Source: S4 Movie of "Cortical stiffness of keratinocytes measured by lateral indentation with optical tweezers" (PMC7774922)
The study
The authors push a microbead held in optical tweezers sideways into single cultured human skin keratinocytes to measure the stiffness of the cell cortex. They compare an immortalized wild-type line (NEB1), an immortalized keratin 14 mutant line (KEB7) and primary wild-type cells (NHEK2).

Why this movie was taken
The bead can only be pressed against a side of the cell without extensive lamellipodia, so the usual shape and behaviour of the cells matters for the method. This is one of three time-lapse recordings (S2 to S4) given as examples of typical cells; all three captions say NEB1. No treatment is mentioned, and the caption mentions no bead indentation. It is a single greyscale transmitted-light panel with no fluorescent marker; it looks like phase contrast, but the paper does not say. The caption speaks of one cell, but two are in view. The recording covers 3 h in 60 frames, so about 3 min per frame if evenly spaced; no clock is printed. Scale bar 25 µm.

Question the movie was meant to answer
How do the position and shape of these cells behave over 3 h in culture?

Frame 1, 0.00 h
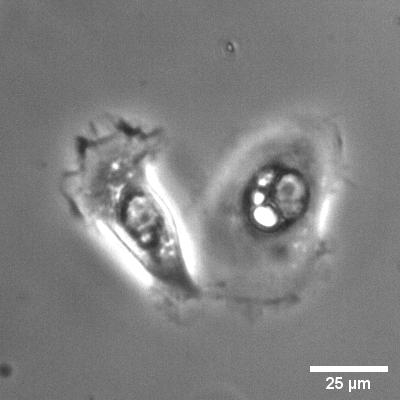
Two human keratinocytes sit on the substrate with free space around most of their edges. In a keratinocyte, an actin–myosin cortex beneath the membrane carries tension, a keratin network (keratins 5 and 14 in basal-type cells) spans the cytoplasm, and adhesions tie both to the substrate. Where Arp2/3-driven actin polymerisation outpaces retraction, the edge extends as a thin lamellipodium; elsewhere contractile bundles typically hold it smooth. The movie tests how far this balance changes cell shape and position over 3 h without indentation, which matters because the bead needs a side lacking extensive lamellipodia.

The narrower cell is already polarised. Its broad end carries jagged, phase-dense folds, probably ruffles lifting off a lamellipodium, while its body tapers to a point near its neighbour's base. Its two long flanks are smooth with strong phase halos, as expected of thick, steep sides, probably under tension and the kind a bead could press. Whether it is migrating cannot be told from one frame.

The rounder cell is spread into a wide, thin skirt around a compact central mound holding the nucleus and several highly refractile bodies, perhaps vacuoles or lipid droplets. Fine dark ridges along parts of its margin suggest modest ruffling without one dominant front. The cells approach each other at the base, but a junction cannot be confirmed.

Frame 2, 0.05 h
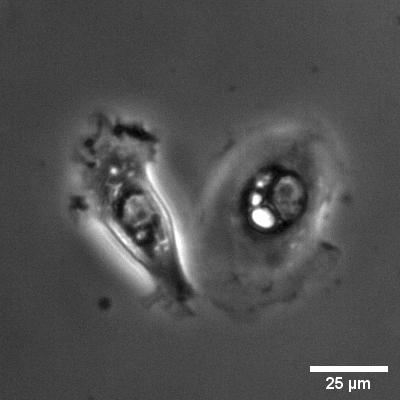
Both cells remodel their thin edges within about 3 min while their bodies stay nearly in place, as expected if actin turns over quickly at the margin and the nucleus-bearing body is held by adhesions and the slower cytoskeleton. In the narrow cell, the jagged folds at the broad end have been replaced by thicker, more compact ones. Probably ruffles are folding back and collapsing while new ones form, so protrusion is active without clear net advance. Its smooth flanks persist, and its tapered end is blunter, with a small fringe at the tip.

The rounder cell's ruffling has moved around its skirt: the long basal ridge has broken into scattered folds, and a thin, ridge-edged lamella is now distinct on the lower outer side. Just above it, the bright steep edge has become diffuse, more than the overall dimming explains, so that edge has probably flattened as the lamella spread. A side suitable for the bead may therefore be short-lived in this cell.

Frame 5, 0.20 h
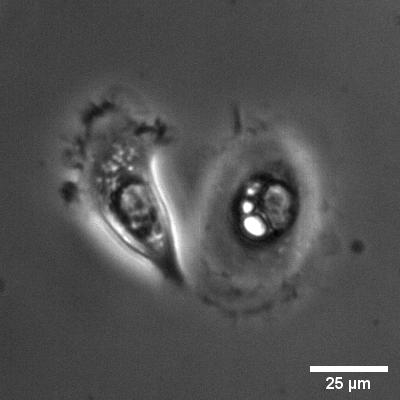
The narrow cell is now pulling in its rear while its front keeps protruding, the first evidence of directed movement after the earlier ruffling without clear advance. Its tail lost its ruffled fringe between about 0.10 and 0.15 h and drew up to a clean point, while a faint, thin lamella now reaches several micrometres beyond the ruffles at the broad end. The nucleus has moved only about 2–3 µm that way, mostly in the last few minutes. Actin assembly probably drives the front while myosin contraction and adhesion release shorten the rear. Both flanks stay smooth, so they remain candidate sides for the bead.

The rounder cell's nucleus and refractile bodies have shifted together, steadily, about 3–4 µm toward its base and its neighbour. The two nuclei moved in different directions, so stage drift alone cannot explain this. Its outer lamella has become fainter, ruffles form an arc along the base, and a spike-like protrusion or upright fold has appeared at the opposite edge. Its protrusion still lacks one stable front.

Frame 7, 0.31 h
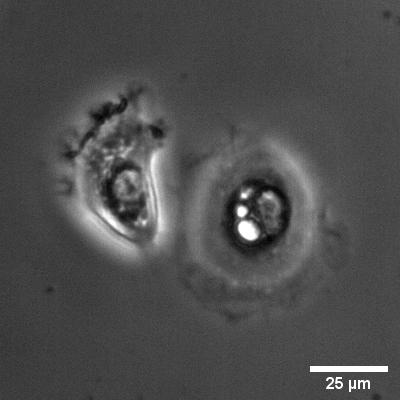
The narrow cell has released its rear and hauled it in: the tail shortens by about 15 µm in roughly 6 min, while the front margin advances little, so the cell becomes shorter and blunter. Both the tail and the nucleus are about halfway at 0.25 h, the nucleus having gained about 2.5 of its 5 µm toward the front. Rear adhesions have probably given way under myosin contraction, but at one frame every 3 min the body's advance cannot be separated in time from the release. The front folds have merged into a nearly continuous ridge. Both flanks stay smooth, but the neighbour-facing one has shortened and moved.

The tail pulls away from the neighbour without a visible tether or distortion of its margin, which argues against a strong junction there. The rounder cell's nucleus and refractile bodies continue about 2–4 µm toward its base and neighbour, and its thick central region looks rounder. Its spike has largely gone by 0.25 h, while thin, ruffled lamellae spread along the base and reappear on the outer side, so it is drifting without one dominant front.

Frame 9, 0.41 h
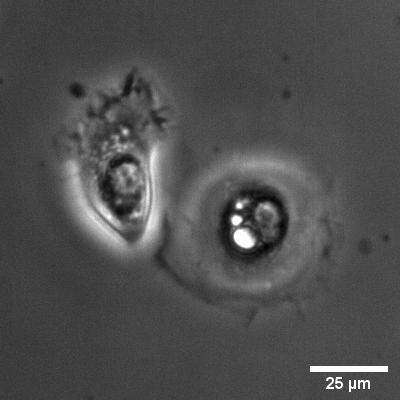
The narrow cell is now steering: it moves protrusion from its outer flank to the end of its long axis. Ruffled ridges thrust about 5–6 µm farther out by 0.36 h, and the extension largely holds at 0.41 h. Ruffling fades on the outer side and the smooth flank lengthens there, probably as contractile actin replaces branched-actin protrusion. The nucleus follows by only about 2 µm. After its fast retraction the tail barely shortens, but after 0.36 h it sharpens and swings about 4 µm away from the neighbour.

The rounder cell is becoming more asymmetric, which qualifies its earlier lack of a dominant front. Its lamella spreads 8–9 µm toward the space the tail vacated, gaining a distinct dark rim, while the opposite edge loses its ruffles, pulls in and becomes smooth, a new candidate side for the bead. Its nucleus continues about 3 µm toward the base. The lamella was near the tail before the swing, so brief contact may have prompted it, but ordinary rear contraction would explain it too.

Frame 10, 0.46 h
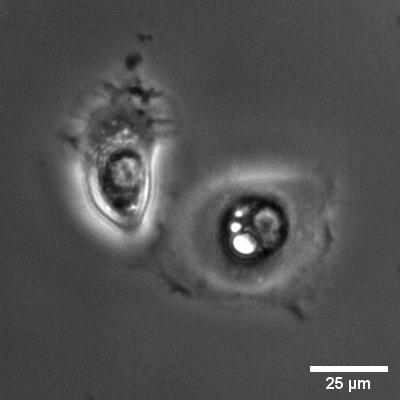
The narrow cell has resumed hauling in its rear. The tail shortens by about 3 µm and rounds off, losing the point it had just sharpened, while the nucleus advances about 2 µm, so rear and body move nearly together. Its thrust-out front ridges have also drawn back into a compact fold, so the last protrusion was not held and the cell is getting shorter at both ends. Fine parallel spikes now project from the neighbour-facing shoulder, either filopodia or retraction fibres left as the ruffle there withdrew. A small ruffle persists on the outer shoulder, so steering toward the long axis is incomplete.

The rounder cell's asymmetry strengthens. Its smooth edge opposite the base pulls in about 3–4 µm and straightens, probably under an actomyosin cable, while the nucleus and refractile bodies move about 2 µm toward the base. The lamella's dark rim near the neighbour breaks into separate folds, while a thin outer lamella remains spread, giving the cell an angular outline. The straightened edge looks increasingly suitable for the bead.

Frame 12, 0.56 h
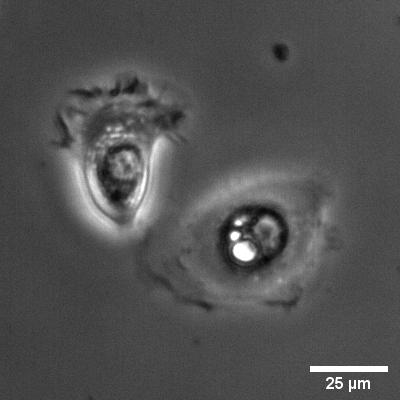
The narrow cell is spreading its protrusion sideways rather than forward, so the shift toward its long axis has not held. By 0.51 h a strong ruffle covers the neighbour-facing shoulder where the spikes stood, and by 0.56 h folds span the end and both shoulders, probably because actin assembly is active across a broad arc. The nucleus gains only about 2 µm. The tail re-sharpens at 0.51 h, then draws in slightly, suggesting a weak rear adhesion that briefly held. Both flanks stay smooth below the ruffled cap.

The rounder cell now has a clearer front: its lamella extends several micrometres beyond the base and below the neighbour's tail, with its scattered folds consolidated into a longer rim. Its nucleus and refractile bodies follow by about 3 µm, while the opposite edge flattens into an oblique line and ruffles on the outer side fade. This looks like migration with rear contraction. The lamella nears the tail, but contact cannot be confirmed. The oblique rear edge remains free of obvious ruffles, so it is still a candidate for the bead.

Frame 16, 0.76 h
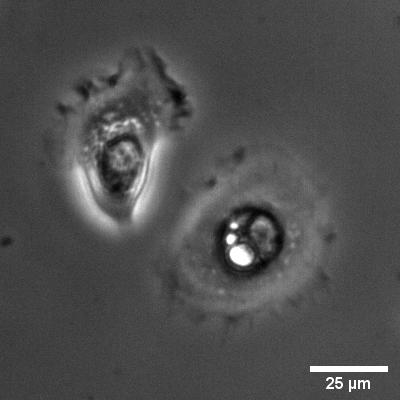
The rounder cell is losing the polarity it had just gained. Its lamella withdraws from beneath the neighbour's tail, and the long basal rim breaks up by 0.66 h, leaving short, scattered folds around the base and outer side. By 0.71 h its smooth oblique edge has flattened and begun to ruffle, so the skirt is nearly round again and its nucleus and refractile bodies move only about 1–2 µm. Probably rear contraction relaxed and actin assembly resumed around the margin. The retreating lamella could reflect contact inhibition, but contact was never confirmed. My earlier candidate bead side was therefore short-lived.

The narrow cell instead focuses its protrusion. Its broad arc of ruffles gives way from 0.71 h to a lobe at the end, toward the neighbour-facing shoulder, extending the front by about 8–9 µm. The nucleus follows by about 3 µm and the tail by only 1–2 µm, so the cell lengthens. The upper outer flank flattens into thin lamella, but the lower flanks stay smooth and steep.

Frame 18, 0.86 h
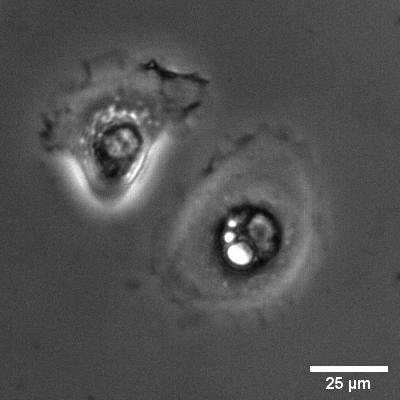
The narrow cell has spread its front into a broad fan while hauling in its rear. The focused lobe was not kept: by 0.81 h a faint, thin lamella reaches past the folds on the neighbour-facing shoulder, and by 0.86 h a long, sharp ridge marks its edge while ruffles also push out on the outer side. The front widens by about 10 µm with little forward advance. The tail gives up its point and draws in about 3 µm by 0.81 h and 3 µm more by 0.86 h, while the nucleus advances about 2 µm in each step. Rear and nucleus thus move in step, as expected if myosin contraction pulls the body forward while rear adhesions yield. The steep flanks shorten and splay but stay smooth, leaving less side for the bead.

The rounder cell now protrudes opposite its earlier drift: the skirt extends about 6 µm away from the base, ruffling along its new edge, while basal and outer folds fade. Its nucleus moves only about 1 µm, so this is reshaping rather than established migration.

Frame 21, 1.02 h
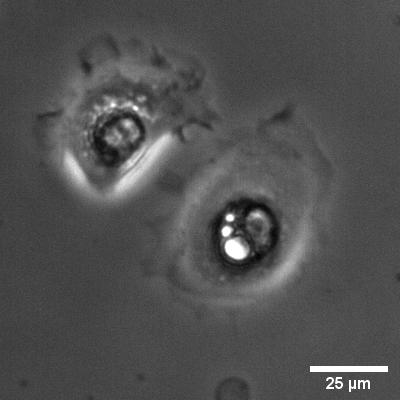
The rounder cell is now starting to move away from its base, so the reshaping I noted earlier has become early displacement. Its lamella extends about 5 µm farther that way and spreads along the outer side, while the basal fringe fades. The nucleus and refractile bodies creep steadily after it, by about 2 µm in all. Actin-driven protrusion, already under way before the nucleus moved, probably came first, with contraction and release at the base letting the body follow. Its lower outer edge is brighter and smoother, probably thicker, and so a possible new bead side.

The narrow cell keeps advancing, its rear drawing in about 4 µm and its nucleus moving about 3.5 µm at the same slowing pace. The distance between them hardly changes, so body and rear travel together. Its front breaks into short folds, then a rounded lobe extends the end by about 6 µm. The outer flank shortens, but the neighbour-facing one straightens, probably under tension, and remains a good bead side. Its shoulder ruffles now approach the neighbour's lamella, without confirmed contact.

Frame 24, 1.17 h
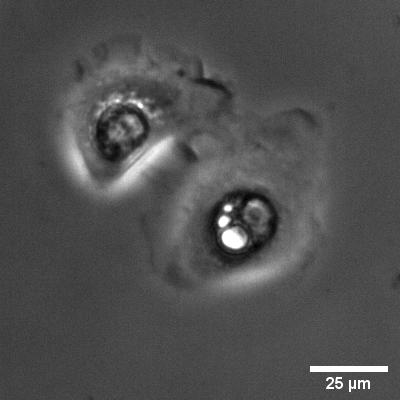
The rounder cell is now migrating away from its base, converting early displacement into sustained movement. Its rear edge contracts about 6 µm, becoming straighter and brighter, probably under an actomyosin bundle as adhesions release. The nucleus and refractile bodies follow steadily by 3–4 µm, while a broad lobe persists at the front. The smooth, steep side I noted on the lower outer margin has shifted round to this rear edge, now the cell's best bead side, although thin lamella remains beside it below the neighbour's tail.

The narrow cell turns its protrusion toward its neighbour. Ruffles form a scalloped crown across its end and outer side at 1.12 h; by 1.17 h the outer folds have gone, that flank is smooth and longer, and a sharp ridge pushes out on the neighbour-facing shoulder. Its nucleus and tail move only 1–2 µm, so it is steering more than travelling. A new fold marks where the two lamellae meet, so touching or overlap is likely, but neither cell visibly recoils and a junction remains unproven.

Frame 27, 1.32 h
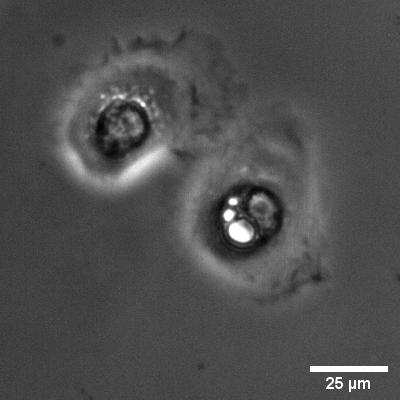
The rounder cell keeps moving away from its base but rebuilds its rear. The thin lamella below the neighbour's tail breaks into spiky folds by 1.22 h, fades by 1.27 h and is gone by 1.32 h, pulling that side in by roughly 10 µm, probably through adhesion release and contraction. The nucleus and refractile bodies follow steadily by about 3 µm. Meanwhile the bright rear edge I called its best bead side softens as ruffling works round from the outer side to cover its outer part, so that judgement held for only minutes. The newly cleared side is now smoother, while the leading lobe loses its sharp rim, leaving polarity mixed.

The narrow cell spreads rather than travels: its shoulder ridge gives way to short folds and a wider, fainter lamella, while its tail rounds and its nucleus moves only 1–2 µm. Its neighbour-facing flank shortens but stays steep. Between the cells, the fold condenses, then becomes a short strand, perhaps a stretched contact or simply a retracting fold.

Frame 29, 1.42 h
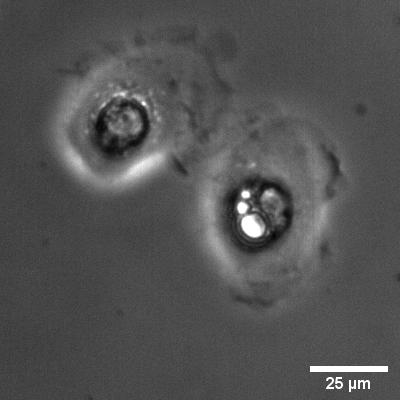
The rounder cell is turning: its body now moves toward the outer side, away from its neighbour. The nucleus and refractile bodies shift steadily by about 4 µm, while the smooth flank recently cleared of lamella pulls in by a similar amount and straightens, probably under an actomyosin bundle. On the upper outer side, a faint lamella spreads by 1.37 h, then gains a thick ruffled rim. Ruffling at the lower outer corner largely collapses, but another fold remains at the base, so protrusion is split between two lobes. The contracting flank is now its best bead side. Contact might have biased this turn, but spontaneous repolarisation would look similar.

The narrow cell remains almost stationary, its nucleus moving under 1 µm, while ruffles work round onto its outer shoulder. Near its neighbour, the short strand broadens into a fan of fine folds, then condenses into a spike with no visible attachment. That favours a ruffling edge over a stretched contact, although the lamellae still lie close together.

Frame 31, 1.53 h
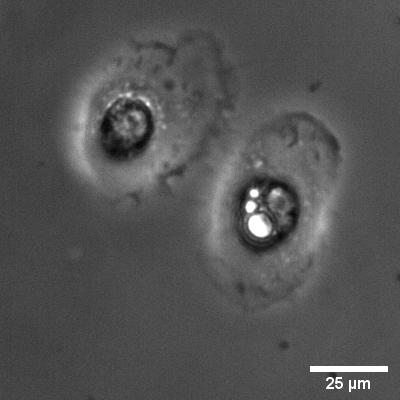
The narrow cell is rotating its polarity: its old tail and neighbour-facing flank turn from contracted edge into protrusive margin. That flank's steep edge dims by 1.47 h, and by 1.53 h thin lamella with small branched folds surrounds the former tail. Meanwhile the outer flank loses its shoulder spikes and draws in about 5 µm, and the nucleus follows by about 2 µm, mostly after 1.47 h. Probably local contractile tension fell, letting branched actin assemble there while the outer flank became the rear. The neighbour-facing flank I called a good bead side is therefore lost; the outer one remains.

The rounder cell continues toward its outer side, its nucleus and refractile bodies shifting steadily by 2–3 µm as its neighbour-facing flank pulls in 3–4 µm. Scattered ruffles consolidate into a nearly continuous rim around the upper outer lobe, but basal lamella persists, so the cell elongates with protrusion still split.

A clearer gap now separates the cells, without visible tethers, again arguing against a strong junction.

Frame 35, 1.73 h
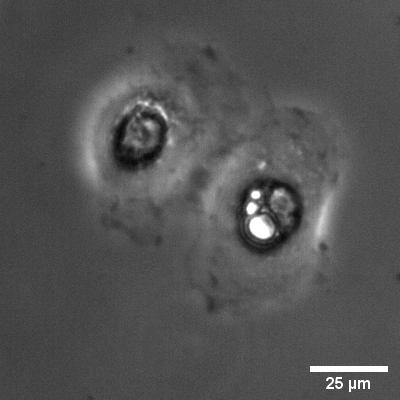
The narrow cell is now migrating toward its neighbour, so the polarity rotation seen earlier has become travel. Lamella spreads from its former neighbour-facing flank and closes the gap by 1.63 h, while another thin lobe extends roughly 10 µm past the old tail. Its nucleus follows steadily by 5–6 µm. The outer flank draws in about 3 µm but stays smooth and steep, probably under actomyosin tension, so it remains the best bead side.

The rounder cell largely stops moving, its nucleus shifting only about 1 µm, and its outward turn stalls. The rim of its upper outer lobe sharpens at 1.58 h, then breaks up and fades, while basal lamella spreads several micrometres back toward the neighbour's side. The lower neighbour-facing flank thus loses its steep edge, whereas a short outer stretch becomes bright and straight, a possible new bead side.

The margins now touch or overlap. Neither body recoils, arguing against strong contact inhibition so far, but overlap cannot be distinguished from a forming junction.

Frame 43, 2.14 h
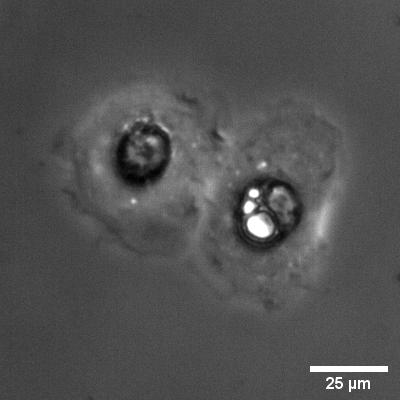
The two cells now hold a lasting contact and spread against each other instead of pulling apart. The steep shoulders facing each other flatten by 1.88 h, dark folds work along the meeting line, and by 2.08 h a narrower bright seam runs between the basal lamellae and persists. Neither body recoils. A nascent cadherin junction is plausible, but persistent overlap could look similar.

The narrow cell has reversed its original polarity. Its old front withdraws by over 10 µm, mostly by 1.93 h, while ruffled lamella spreads over its former outer flank and tail, consolidating into a long rim. The nucleus moves about 6 µm toward the old tail, slowing after 2.08 h, and this brings the two nuclei about 4 µm closer. Its travel has thus turned from heading straight for the neighbour to sliding along it. The outer bead side is lost by 1.88 h; a steep edge at the new rear softens by 2.14 h.

The rounder cell's nucleus shifts under 1 µm despite shifting basal ruffles. Its short, steep outer edge persists, probably held by contractile actin, making it the best bead side.

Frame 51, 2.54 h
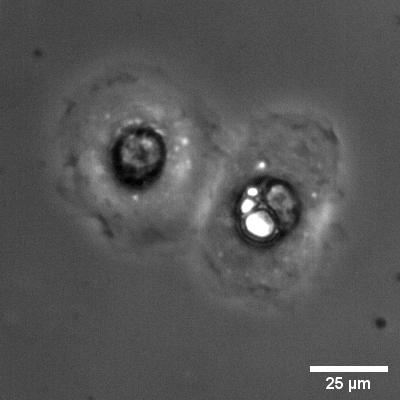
The narrow cell has stopped travelling and lost its new polarity: it now spreads around nearly all its free margin. The long rim by its old tail peaks as a sharp ridge at 2.19 h and breaks up by 2.29 h. Ruffles then work round the outer side onto the recent rear, where the skirt spreads about 5 µm. Its nucleus shifts only 1–2 µm. Probably rear contraction relaxed and branched actin now assembles all round, so tractions balance. Small bright granules, perhaps vesicles, gradually gather beside the nucleus on the neighbour's side.

The contact holds without recoil, and by 2.39 h its seam is longer and straighter. That fits tension along a maturing junction, but two steep edges pressed together would look similar.

The rounder cell's nucleus moves under 1 µm while ruffles flicker at its base and far end. Its steep outer edge persists through 2.49 h, then looks broader, with faint folded lamella beyond it, so the last good bead side is deteriorating.

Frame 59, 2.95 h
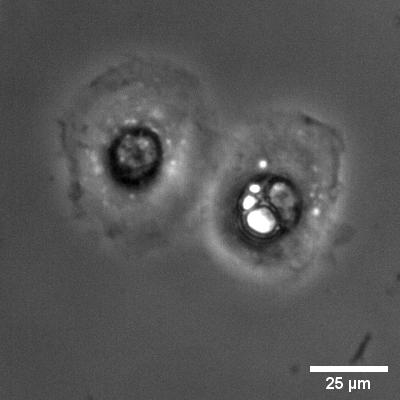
The rounder cell is contracting its base into a smooth rear, while both cells concentrate protrusion away from each other. Its lower neighbour-facing lamella begins withdrawing by about 2.69 h, and by 2.80 h a curved, steep edge replaces it; the base retracts roughly 6–7 µm in all. Adhesion release and a cortical actomyosin bundle probably drive this. Its nucleus moves only about 1 µm, but a ruffled rim sharpens opposite, on the upper outer edge. The old steep outer edge is lost to folds and thin lamella, so the new rear becomes its best bead side.

The narrow cell's outer ruffles form a long ridge opposite its neighbour at 2.69 h, scatter by 2.80 h and re-form by 2.90 h, and its nucleus shifts 1–2 µm that way. From about 2.75 h a bright band strengthens beside the nucleus on the neighbour's side, so the body is probably thickening there as the contact loosens.

As the lower contact opens, the straight seam shortens and fades without visible tethers, weakening my maturing-junction reading. Contact may be biasing both polarities outward, but spontaneous turning is equally possible. Over nearly 3 h, thin edges have reorganised within minutes, but steep sides have lasted from minutes to over an hour, so their lifetime cannot be assumed.

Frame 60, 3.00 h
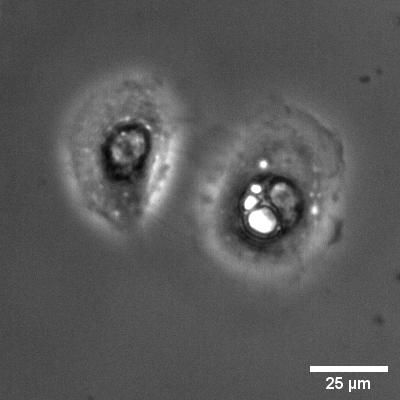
The narrow cell has abruptly contracted and let go of its neighbour, its fastest change of shape since the early tail retraction. Within about 3 min, its neighbour-facing lamella withdraws by roughly 10 µm and the skirt below the nucleus draws into a taper, leaving a teardrop with two smooth, steep flanks. The nucleus narrows and shifts about 3 µm away from the neighbour. Adhesion release and a burst of myosin contraction are the likely cause. The outward ridge I took for consolidating protrusion has gone, so that polarity did not hold.

A clear gap opens without obvious tethers or displacement of the neighbour's nucleus, which argues further against a strong junction. Delayed contact inhibition is possible, but spontaneous retraction would look the same.

The rounder cell's body barely moves. Its neighbour-facing margin spreads about 3 µm into the gap and its smooth rear softens slightly, while its outer ruffles persist. The narrow cell's flanks are now the best bead sides, regained in minutes.

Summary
A keratinocyte's shape and position depend on where actin polymerisation extends its edge, where the contractile cortex pulls it in, and where adhesions hold. Molecular roles are inferred here, since nothing is labelled. Thin edges remodelled within 3 min, while nucleus-bearing bodies moved more slowly. The narrow cell began polarised, with a ruffled front and smooth flanks. It hauled in its tail by about 15 µm around 0.25–0.31 h and advanced until about 1.0 h, its rear and nucleus moving in step. It then steered, rotated its polarity (1.4–1.5 h), moved toward its neighbour and turned back, its old front withdrawing by 1.93 h. The rounder cell drifted toward its base, paused near 0.7 h, moved away from the base from about 0.9 h, turned outward near 1.3–1.4 h and nearly stopped after 1.6 h. The thin margins probably touched first at 1.17–1.42 h and parted by 1.53 h, then met again around 1.63–1.73 h and stayed together for about an hour. The contact opened progressively after about 2.69 h, and by 3.00 h the narrow cell had contracted into a teardrop.

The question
The movie answers this clearly for these two cells, but only partly for NEB1 cells in general. Position changes modestly: the narrow cell's nucleus is 26 µm from its start at 1.02 h, 28 µm at most (1.42 h) and 20 µm at the end. The rounder cell's wanders up to about 15 µm (0.8 h) and ends only about 3 µm away. The cells in the paper's two other recordings, described as showing no notable migration, wander roughly 15–25 µm, so this is a similar scale. Shape changes much faster, between tapered, fan-like, round and teardrop forms (0.00, 0.86, 1.73, 3.00 h). Smooth, steep sides vary widely in lifetime. Two on the rounder cell lasted about 10–15 min (0.41–0.66 and 1.02–1.22 h), but its outer edge stayed steep for about an hour (1.5–2.5 h), and the narrow cell's flanks lasted 1.4 h or more while shortening and shifting. The other two cells kept a steep, bright margin around most of the body, so the widely spread state seen here is not the only typical one. A bead side should therefore be chosen just before indentation. Stiffness was not tested.

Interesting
First, after the early tail collapse the narrow cell's rear and nucleus advance together, staying about 19–22 µm apart from 0.31 to 1.3 h while its front repeatedly reshapes. Body and rear may be pulled as one mechanical unit. I am confident of the shared pace, less of the cause, and 3 min sampling would miss a short lead by either. Faster imaging of labelled paxillin and myosin, with local myosin inhibition, would test it.

Second, the cells probably touch twice, the second time for about an hour, and each time separate without visible tethers. This could be overlap, a weak junction or delayed contact inhibition. Separation is clear, but its cause is uncertain. E-cadherin imaging at low and high calcium, with blocking antibody and isolated-cell controls, would discriminate.

Third, the rounder cell's refractile bodies persist for 3 h beside the nucleus and travel with it. Their bright area grows by roughly 40% by 2.3 h, and further bright bodies appear by 3.00 h. They could be vacuoles, lipid droplets or engulfed material, and might affect local mechanics or mobility. I am confident that they move together, less that they truly swell, since brightness and focus affect their apparent size, and not of their identity or effect. Lipid, lysosome and fluid-uptake dyes would identify them, and indentation of cells with and without them would test their effect.

